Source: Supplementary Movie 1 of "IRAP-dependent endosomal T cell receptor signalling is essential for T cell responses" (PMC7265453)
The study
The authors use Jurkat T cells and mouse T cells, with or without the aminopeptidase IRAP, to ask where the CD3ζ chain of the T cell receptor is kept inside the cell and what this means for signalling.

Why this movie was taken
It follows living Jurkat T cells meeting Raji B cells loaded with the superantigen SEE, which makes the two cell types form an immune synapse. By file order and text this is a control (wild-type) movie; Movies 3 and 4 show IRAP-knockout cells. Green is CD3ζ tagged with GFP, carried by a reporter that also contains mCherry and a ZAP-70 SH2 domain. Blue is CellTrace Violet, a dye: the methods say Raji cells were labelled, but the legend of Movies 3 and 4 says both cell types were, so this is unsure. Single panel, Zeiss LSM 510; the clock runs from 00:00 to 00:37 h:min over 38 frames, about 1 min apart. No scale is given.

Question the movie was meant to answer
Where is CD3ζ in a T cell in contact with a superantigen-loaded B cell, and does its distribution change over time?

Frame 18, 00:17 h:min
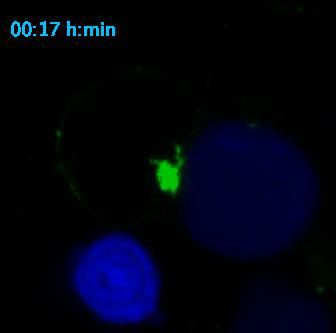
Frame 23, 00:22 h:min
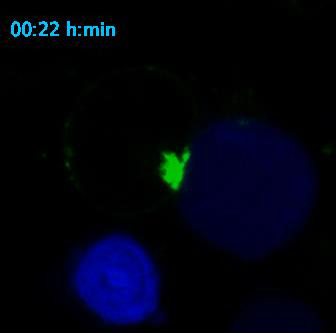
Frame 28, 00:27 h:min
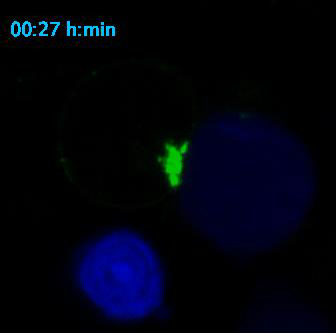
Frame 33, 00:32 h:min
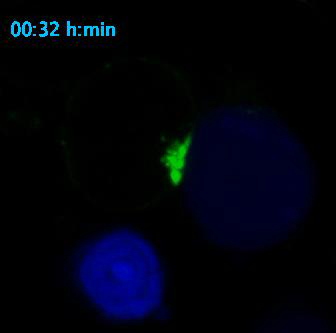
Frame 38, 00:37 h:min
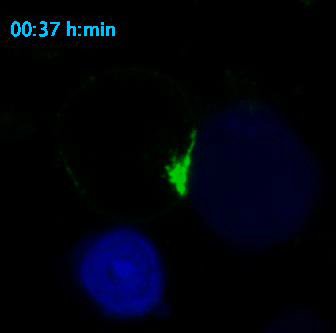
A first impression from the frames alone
A thin CD3ζ strand is drawn out while its tip stays in place. Frames: the tapering tip breaks at 00:34, re-forms at 00:35 and becomes a long, thin, slightly beaded strand by 00:37. The store slides away along the Raji cell while the tip barely moves. Inference: one end is held and the other is pulled, as for an endosomal tubule anchored under the membrane, or receptor bound to SEE-MHC and still linked to the store. If tension draws the tubule, cell sliding itself could shape the receptor compartment. The movie ends just as this develops.

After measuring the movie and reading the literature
Receptor strand stays put as T cell slides
In one filmed cell, the far end of a thin line of receptor stayed level with the partner B cell while the T cell and its receptor store slid away, but the movie cannot tell whether the line is the T cell's surface at the contact or a tube drawn out of the store.

The tests that would decide what this strand is (membrane dye, surface-versus-internal receptor, z-stacks, FRAP) cannot be run on this movie. What follows rests on one cell.

A wild-type Jurkat cell holds a bright internal CD3ζ store facing a Raji cell. At the end of the movie a thin line of receptor lengthens from 3 to 25 pixels on the Raji side of the store. Meanwhile the store slides about 20 pixels relative to Raji, and the T cell outline moves down as well. The tip is steadier relative to Raji (SD 2.1-2.8 pixels) than to the store or T cell (5.8-6.9), at four of four thresholds. So the reader's central point, one end held while the store moves away, stands for this episode.

It needs limits. The line does not break at 00:34; it dims. A similar strand existed in frames 13-18, and when it collapsed its tip jumped 11 pixels relative to Raji. A held tip is therefore seen in one of two episodes. In frame 38 the tip itself advances 6 pixels and total green rises 9%, so extension or a slight focus change adds to the longest strand.

What the line is remains open. I favour receptor in or under the contact membrane (about 45%): the tip meets the faint cell outline, and a knockout cell without a bright store forms a similar line along its edge in Movie 4. Two of my own tests do not back this. Strand-only signal rises as it lengthens, at constant signal per row, which a drawn tubule would also give. A straight extension of the outline misses the strand in seven of seven frames, although a curved contact could explain that. An anchored tubule stays possible at about 30%. Binding by superantigen, and sliding as the cause, are inference.

None of three other movies shows a strand with a held tip, and none shows clear sliding with a store, so cause cannot be tested there. The paper describes dynamic supply from the internal pool; I found no strand in the text passages searched or in the conjugate and reporter figures opened. The nearest paper I opened shows moving T cells drawing out microvillar tails and leaving TCR on partner surfaces; TCR tubules in Jurkat cells are also known. What is left as new is a single example linking a store, a strand and sliding.

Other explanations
1. Endosomal tubule drawn from the store with an anchored tip: about 30%. For: joined to the store, near-constant width and signal per row as it grows, tip held, strand lying inside the straight-line extension of the outline. Against: tip meets the outline; lines also form without a bright store. Not excluded.

2. Surface protrusion or microvillus-like tether held by Raji: about 12%. For: tip held during sliding; known in other T cells. Against: no separate gap or protrusion is resolved.

3. Focus change or rotation bringing an edge-on contact into view: about 13% as the main cause, and a likely contributor in frame 38 (9% more total green). Against: growth over several frames and steady neighbour sharpness.

Sliding as cause: strand length correlates with store position relative to Raji (Spearman 0.54, frames 14-38; 0.61, frames 19-38), but frames are not independent, store position enters the comparison, and it is one cell.

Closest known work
All opened in passages only. Nearest: PMC6128830: moving T cells draw out microvillar tails on antigen-bearing cells and leave TCR-rich particles, more when motile. Same: receptor kept at the partner during movement. Differs: mouse T cells, surface microvilli, no internal store.

PMC6912536: internalised TCR in GRAF1/Cdc42 tubules in Jurkat cells on activating glass. Same: TCR in tubules. Differs: no partner cell, no sliding.

PMC5913236: mobile TCRζ endosomes behind the synapse, including fixed Jurkat-Raji-SEE conjugates; no strand. PMC7614748: CD3ζ by electron microscopy, mostly in ectosomes, with some tubules. PMC6255827: CD3ζ-mCherry store polarised to Raji cells, live. PMC6616304: review of polarised TCR recycling.

Left as new: only a line continuous with a polarised CD3ζ store whose tip stays level with Raji during sliding, in one cell.

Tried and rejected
Break at 00:34: a dimming, not a gap. Whole-field drift: rejected, store and Raji move oppositely. My earlier claim that strand signal falls or does not rise: withdrawn after the strand-only measure rose. A Raji-frame box does not settle it either: 18719 in frame 32, 7625 in 37, 9220 in 38, mixed with store edge. My earlier claim that the strand is in line with the outline: narrowed to the tip, because straight extrapolation misses in 7 of 7 frames. Circle fits of the faint T outline were noisy. Correlation with sliding velocity (0.51) was not relied on, because of autocorrelation.

